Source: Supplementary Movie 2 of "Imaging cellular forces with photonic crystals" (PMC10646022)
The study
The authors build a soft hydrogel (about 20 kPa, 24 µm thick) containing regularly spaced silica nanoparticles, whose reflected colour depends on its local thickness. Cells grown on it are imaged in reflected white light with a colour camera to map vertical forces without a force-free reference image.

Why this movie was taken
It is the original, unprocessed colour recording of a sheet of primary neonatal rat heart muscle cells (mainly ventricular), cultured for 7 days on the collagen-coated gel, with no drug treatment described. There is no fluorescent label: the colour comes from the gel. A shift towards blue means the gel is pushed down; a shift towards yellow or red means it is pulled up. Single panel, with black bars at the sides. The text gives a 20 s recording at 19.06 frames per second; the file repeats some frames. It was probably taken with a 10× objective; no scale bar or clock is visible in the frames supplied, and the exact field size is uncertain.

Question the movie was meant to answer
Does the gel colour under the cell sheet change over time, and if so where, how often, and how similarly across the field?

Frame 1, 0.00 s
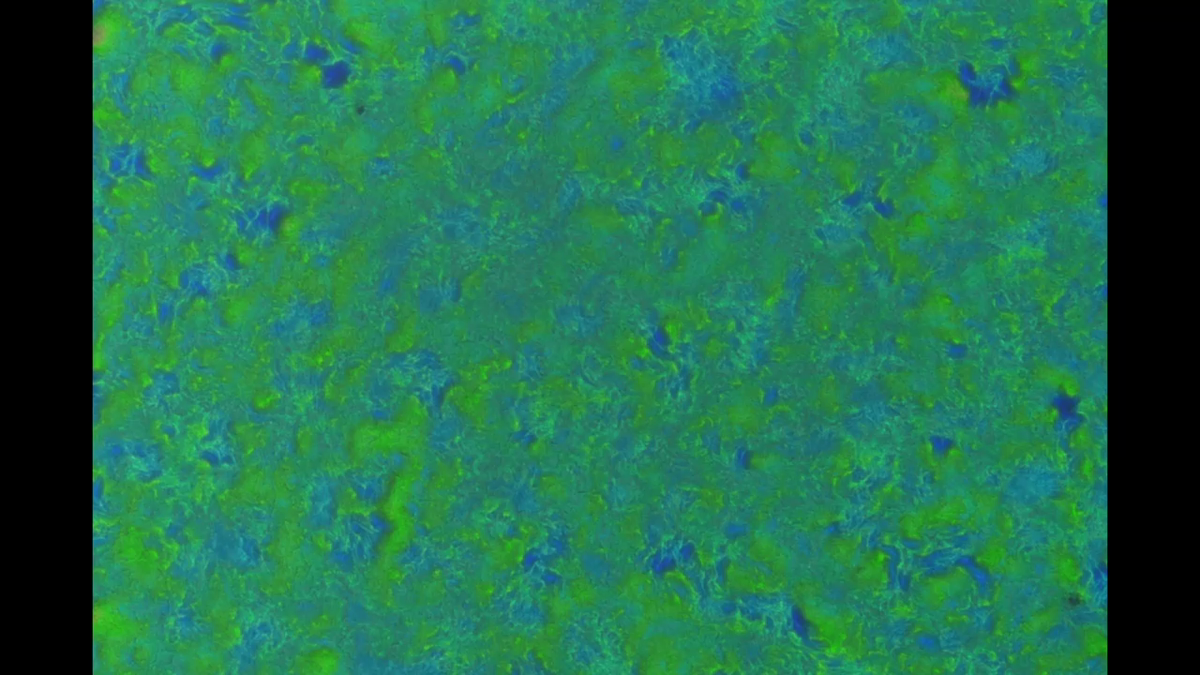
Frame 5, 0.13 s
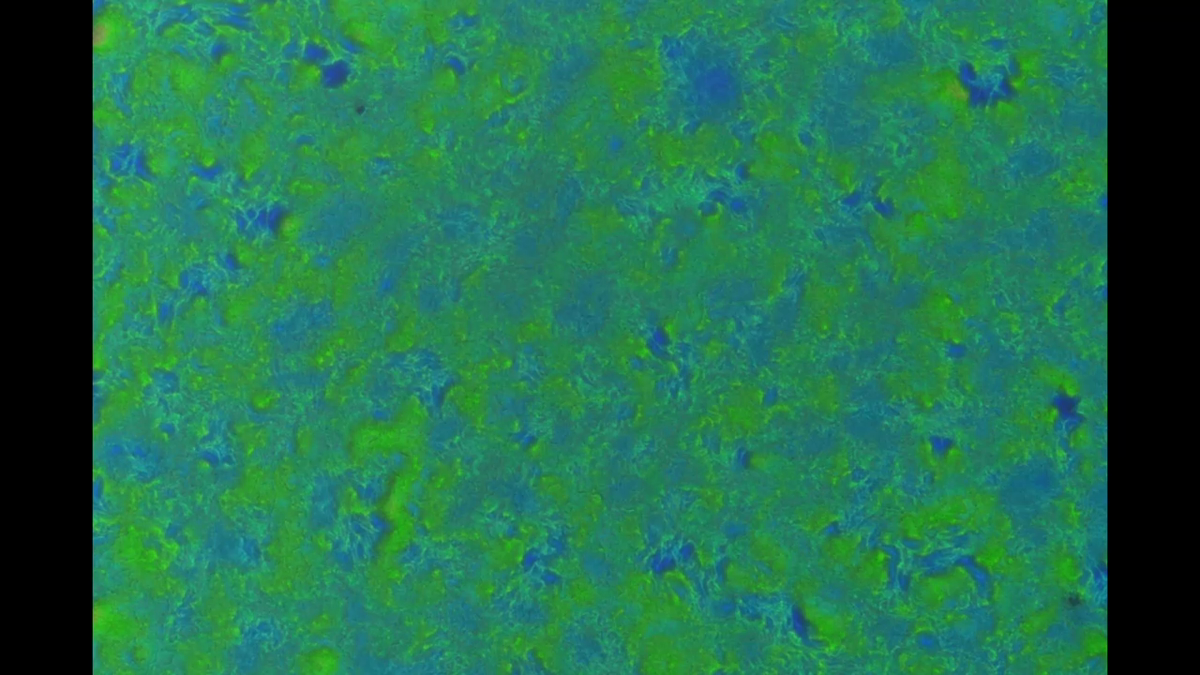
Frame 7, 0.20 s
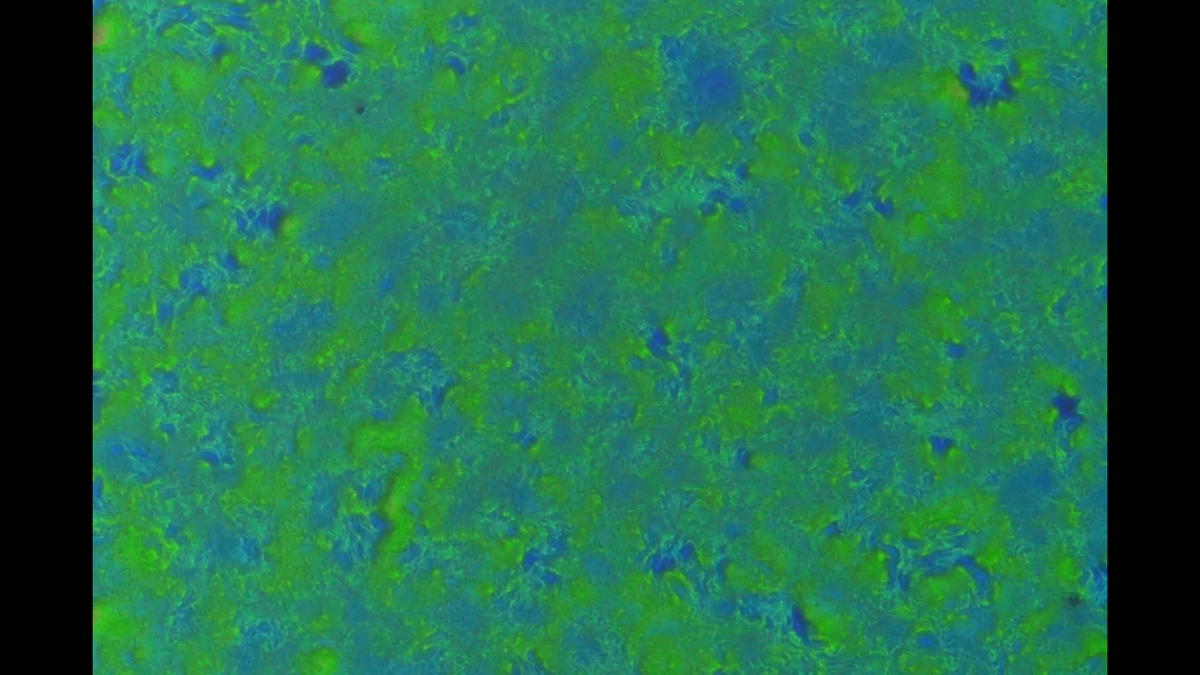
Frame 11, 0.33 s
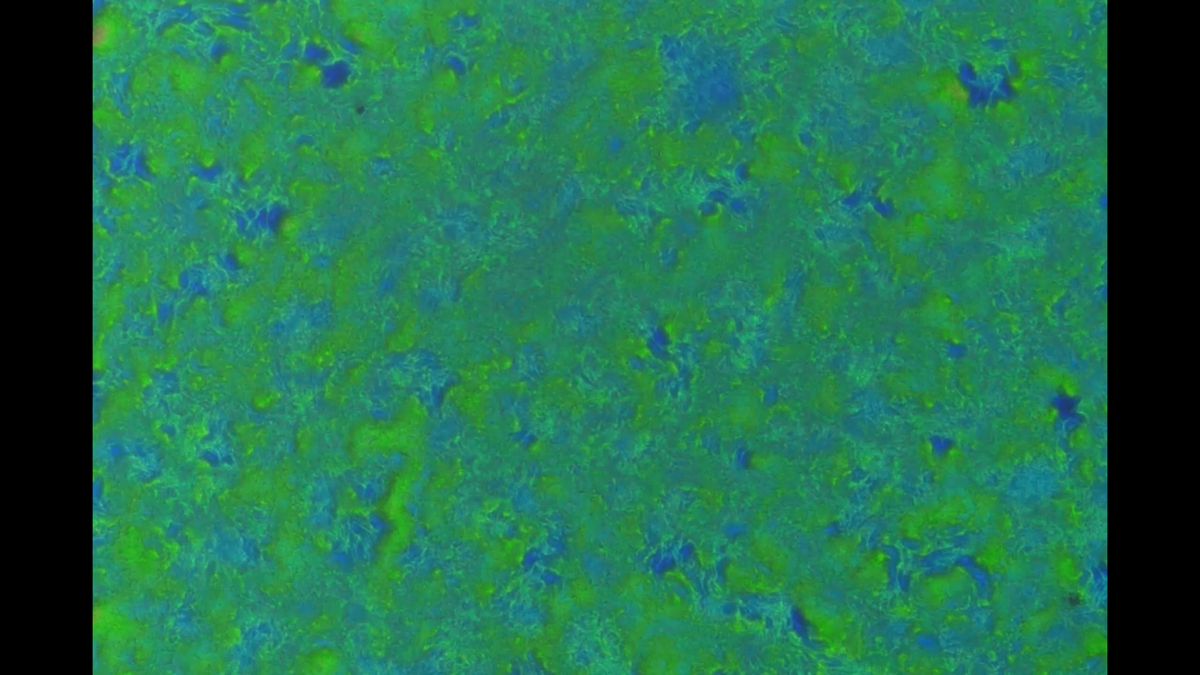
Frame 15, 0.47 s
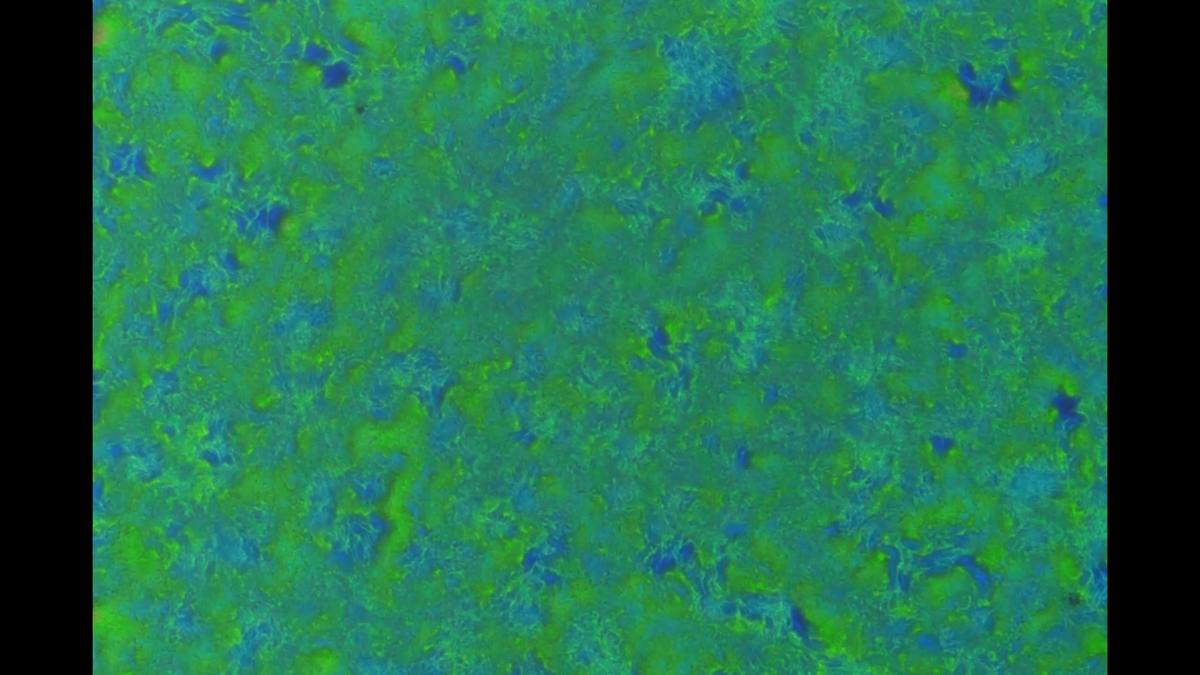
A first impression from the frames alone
The lower cells load and release before the upper cells in every beat, which could be slow conduction or a scan delay. My notes found the same order on upstroke and release throughout, with a lead of about 15-30 ms. At 0.33 s the lower edge keeps about 15% of its load and the upper edge about 65%; 17.13 s shows the same order. If this is electrical spread across roughly a millimetre, it is only a few cm/s, unusually slow for a ventricular monolayer, and would imply poor coupling, non-muscle cells in between, or local mechanical delay. A camera reading rows from top to bottom would also sample the lower rows later and make them look ahead at both load and release, by less than one frame interval (about 52 ms), as observed. A curved front would argue against a pure scan effect. The colour movie thus holds sub-frame timing information, but its cause is open.

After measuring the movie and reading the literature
Camera scanning mimics a wave across beating cells
The lower part of this heart-cell sheet seems to beat about 26 ms before the upper part, but most of that delay is probably the camera recording its picture line by line from top to bottom, as a sideways jolt in one companion movie indicates.

A sheet of rat heart cells beating in step should still show a small order, because excitation passes from cell to cell. The first reader saw the lower cells move first and asked whether this was slow conduction or the camera. The deciding test could not be run on this movie, which contains no jolt; it was run on the drug movie, assumed to share camera mode and orientation.

The order itself is seen. The bottom is ahead in 15 of 15 mid-contraction and 31 of 31 mid-relaxation frames. Folded over 44 beats, contraction at the bottom leads the top by 26.3 +/- 0.7 ms, with 2 ms across the width; row medians follow a line to 0.8 ms. The slower limb agrees at 23-27 ms but is noisy. What the first reader called release is probably contraction.

In the drug movie, at about 3.1 s and before regular beating, the whole field jolts. In the frame caught mid-jolt the top has completed 25% of the shift and the bottom 58%, smoothly by row (R2 0.99), with no trend across columns (R2 0.02). A rigid shift has no excitation wave, so lower rows appear to be recorded later, which makes lower cells look early. Four of four near-rigid steps agree, but all come from one handling episode; seven less rigid candidates are mixed, including one clearly opposite. Two jolts during beating lean the same way but also show column trends. Row-wise frame blending would look similar and would also be an artefact. I put row-by-row recording as the main cause at about 82%.

Read as conduction, the delay would be about 2.2 cm/s, against 21-27 cm/s in comparable sheets. Slow local conduction exists, so speed alone does not decide.

Readout is not everything. The slope is steeper at left than right, and within-row differences repeat between movie halves (r = 0.985); a shutter cannot do this. What remains after subtracting 18-26 ms corresponds to 7-34 cm/s, so its size and cause are untested: conduction, kinetics or drag. In the drug movie the beat order is patchy and the top leads, so the bottom-first order does not repeat (0 of 1).

The paper calls the sheet synchronous and names a CMOS camera; passages found do not mention shutter or delay, and Figures 1, 3 and 4 and the supplement show no timing map. The claim is limited to this one recording: its region-to-region timing, and velocity maps made from two frames, should not be read as conduction without a row-time check. Rotating the camera by 90 degrees would settle it.

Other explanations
1. Slow electrical spread makes most of the delay: about 8%. Field about 0.88 x 0.59 mm (inferred from the 0.18 um pixel) gives 2.2 cm/s uncorrected, against 27 cm/s in pure and 21 cm/s in mixed neonatal rat monolayers. For: reproducible, both limbs, slope differs left to right. Against: near-exact row alignment would be coincidence, and row exposure of the same sign and near size is seen in Movie 3.
2. Readout plus a small real delay: part of the best account. After subtracting 18-26 ms the apparent speed is 7-34 cm/s, so it is undetermined.
3. The residual is local contraction kinetics or mechanical drag: open. Movie 3 patchy delays of about -50 to +50 ms show that non-row timing exists.
4. Row-wise blending of successive frames by recording or compression instead of sensor readout: about 5%. It would also grade by row; I cannot fully separate it, and it too would be an artefact.
5. Repeated frames, lamp change or focus drift: under 5%; these act on all rows alike and would not lock to the beat by row.

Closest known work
Nearest opened: PMC13289718 (passages): rolling-shutter rows are captured in sequence so motion is a function of row. Same mechanism; it treats image distortion, not apparent beat delay. Left as new: only the application to this recording. PMC3564921 (opened, passages): 27.27 cm/s in neonatal rat myocyte monolayers, 21.18 cm/s with myofibroblasts; same cell type, electrical mapping. PMC4452796 (opened, passages): neonatal rat sheets with local delays 0.15-0.66 s/cm in a re-entrant path, about 1.5-7 cm/s, so a slow speed does not exclude a wave. PMC7511828 (not opened): motion in human stem-cell heart sheets. Searches for rolling shutter in cardiac or microscope video found no direct match.

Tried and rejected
Uncalibrated folding gave -50 ms contraction and -25 ms relaxation; replaced by rank calibration because its time axis was stretched. Beat order in Movie 3 as a shutter test: opposite sign, patchy, so uninformative rather than supportive. Survey of all candidate jolts in the quiet parts of Movie 3: 11 candidates, 4 near-rigid agree, 7 mixed. In-beat jolts: row trends stronger than column trends but column trends present (dy -0.15 and -0.28 across columns), not counted. Jolt search in Movie 2: none. Absolute readout time cannot be fixed without exposure and jolt duration.

